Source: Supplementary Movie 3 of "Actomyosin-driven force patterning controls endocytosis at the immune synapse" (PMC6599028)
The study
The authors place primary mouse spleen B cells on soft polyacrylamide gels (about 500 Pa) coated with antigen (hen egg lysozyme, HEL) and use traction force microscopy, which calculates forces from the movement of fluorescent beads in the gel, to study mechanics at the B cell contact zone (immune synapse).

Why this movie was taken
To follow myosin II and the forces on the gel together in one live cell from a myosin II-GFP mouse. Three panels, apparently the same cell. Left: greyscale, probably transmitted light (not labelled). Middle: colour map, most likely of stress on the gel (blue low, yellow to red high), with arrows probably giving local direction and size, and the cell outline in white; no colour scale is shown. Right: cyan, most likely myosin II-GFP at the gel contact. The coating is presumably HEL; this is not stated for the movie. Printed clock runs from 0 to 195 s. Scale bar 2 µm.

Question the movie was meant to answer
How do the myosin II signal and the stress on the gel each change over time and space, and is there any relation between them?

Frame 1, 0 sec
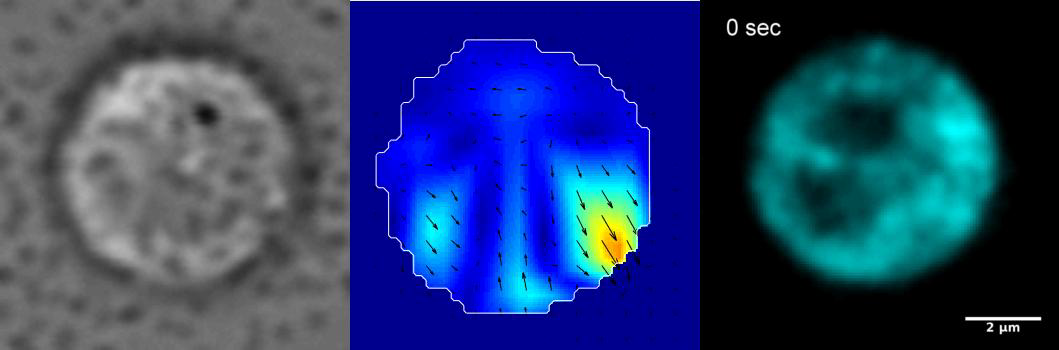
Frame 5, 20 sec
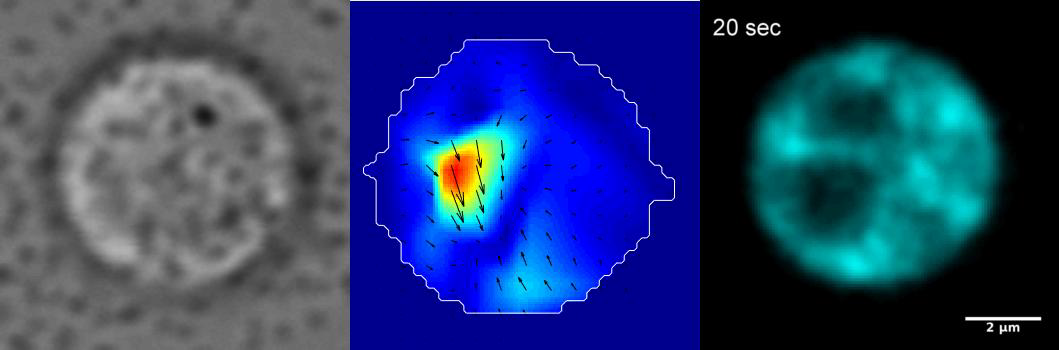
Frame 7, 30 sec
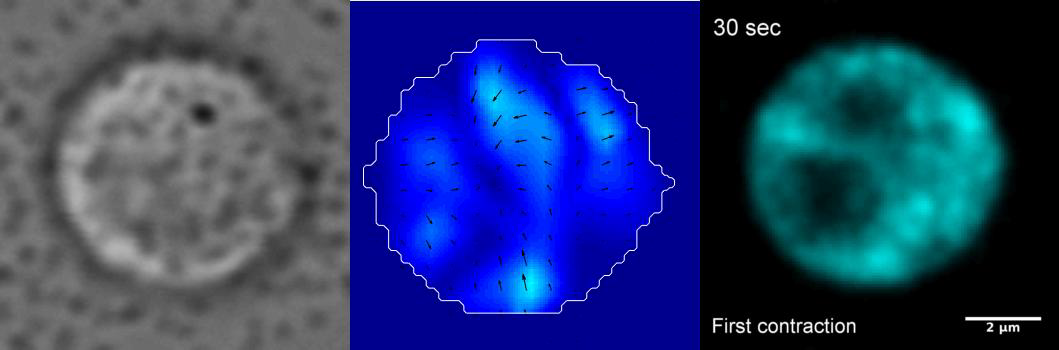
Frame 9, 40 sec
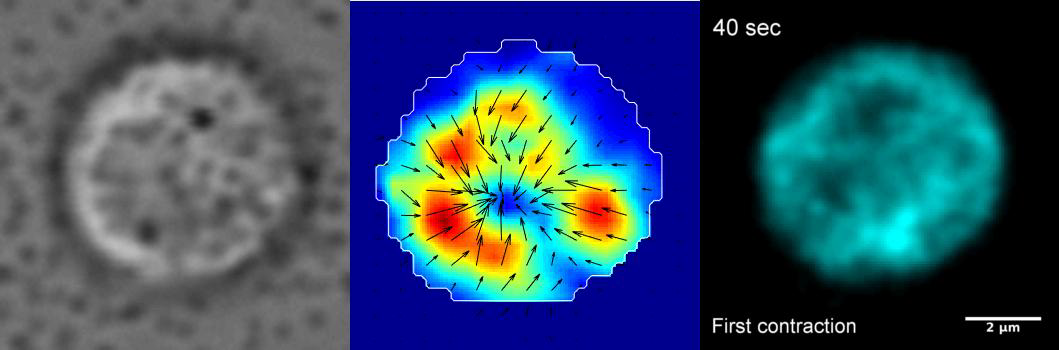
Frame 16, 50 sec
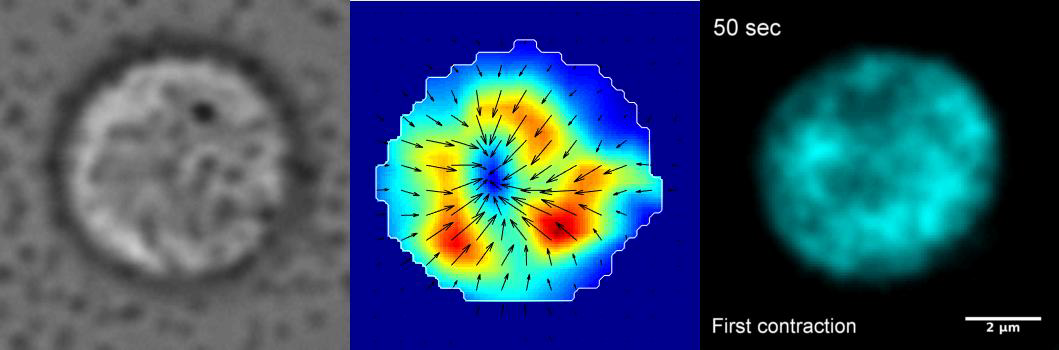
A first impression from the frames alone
One rim site pulls inward in almost every phase, including the quiet ones. Frames: a patch of inward stress returns at nearly the same place on the lower rim, within about 0.5 µm by eye. It appears at 0-5, 20-35, 60-75, 100-105, 115, 125, 135-150, 180 and 185 s, so in both contractions and in phases when most other sites are silent. Foci elsewhere come and go. Inference: the cell may keep a long-lived anchorage here, such as a stable BCR-antigen cluster, while other links turn over within seconds. Alternative: one well-placed bead could make the reconstruction report force here repeatedly.

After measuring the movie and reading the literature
One rim site is mapped pulling inward repeatedly
In one B cell, a spot at the lower edge of the contact is mapped as pulling inward in 39 of 40 time points, but only one tracer bead lies close to it and the excess over other sites is not statistically clear, so a lasting cell anchor is possible but not shown.

B cells on soft antigen gels squeeze the gel in pulses. The claim is that one place on the lower rim of this cell pulls inward even between pulses, like a long-lived anchor. The decisive test cannot be run: it needs the authors' unstressed reference image, and a cluster would need an antigen or BCR channel.

The pattern is in the published maps. In 40 distinct maps of one cell, the lower rim is the most often loaded of twelve sectors: above 0.3 in 75% of all maps and 44% of quiet maps, with the left flank close at 68% and 39%. Its arrows point inward in 39 of 40 maps, and it has a local maximum in 34, although within 0.5 µm of the median place in only 22. Its quiet mean vectors are the largest in the map. Yet rotating whole episodes at random produces an equally dominant sector with p = 0.43 for quiet occupancy, 0.09 for quiet mean and 0.055 overall, and the patch weakens in the last 30 s.

Supplementary Movie 1 proved to be the bead movie of the same cell (outline areas r = 0.998). One bead lies 0.22 µm from the site and the next 1.0 µm away, the sparsest sector of the rim within 0.8 µm. The exact position of the patch is therefore probably set by that bead (inference).

The contraction force there is real: neighbouring beads move inward too, and deleting the one bead lowers the sector only from 23.9 to 21.5 Pa. But deleting the four nearest beads halves it to 12.6 Pa, and even with all beads it ranks only sixth of twelve in my reconstruction.

The quiet signal stays open. The bead's quiet position scarcely changes, as either a constant pull or a constant reference error would predict. My reconstruction must take late quiet frames as zero and does not reproduce the authors' quiet maps (r about 0.07). Coherent quiet vectors that are not inward also occur. Fixed patches, direction unmeasured, appear in 2 of 2 other HEL or wild-type cells and 0 of 1 myosin KO cell, but 1 of 1 BSA cell has a weak one.

The paper reports inward peripheral pulses on an energy plateau and shows wild-type maps with similar patches over minutes, without measuring single-site persistence. Simulations elsewhere show that small sites at low bead density are poorly reconstructed.

Verdict: pattern confirmed in one cell; lasting anchorage unproven; a BCR-antigen cluster untested. Modest interest.

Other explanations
1. Long-lived resting tension or adhesion at this site (first reader's idea), about 30%. For: inward in 39 of 40 maps; largest quiet mean vectors; fixed patches in 2 of 2 other HEL/WT cells, 0 of 1 KO. Against: one bead within 1 µm, rotation test p = 0.43 and 0.09 for quiet maps and weakening in the last episode, BSA patch, rank 6 of 12 in my reconstruction. A BCR-antigen cluster specifically: untested.
2. Pure mistracking of one bead, about 8%. Against: bead 128 is tracked in every frame, r = 0.74 with map stress, neighbours agree in contractions, deletion has little effect.
3. Stage drift, about 2%. Far-bead median drift was at most 0.3 px (about 23 nm) and was subtracted; it would move the whole field.

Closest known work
Nearest opened: PMC6599028 (source). Same: inward peripheral force on a plateau, so some force between pulses is already reported. Left as new: only that in one cell a given rim stretch is loaded in most maps.
PMC5292691 (opened, passages): simulations showing that accuracy at small force sites depends on bead density and closeness and is sensitive to noise; the same technical problem, other cells.
PMC5325618 (opened, passages): traction peaks are overestimated even without noise.
PMC9389945 (opened, passages): review of TFM in immune cells; stress-free reference and bead mismatch; no persistent B-cell site in the passages read.
PMC9142150, PMC6591008, PMC6946705, PMC12993941 (abstracts only): actomyosin arcs, BCR microclusters, microparticle forces, immobilised ICAM1; no persistence map of one rim site in the abstracts.

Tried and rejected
Point-wise regularised inversion agreed poorly with the authors' maps (r at most 0.56; quiet 0.02); replaced by interpolation plus FTTC. Zero-stress intercepts from unsigned stress looked strongly negative at the site; with signed stress the site bead (-26 nm) lies within other rim beads (-75 to +61 nm). Masks of a few frames in a check were wrong and redone in a check. Some in-cell tracks were mislinked (bead 112, for example); 12 in-cell beads were dropped before a check. My first draft omitted the four-bead deletion result and the joint-highest ring simulation, both now given.

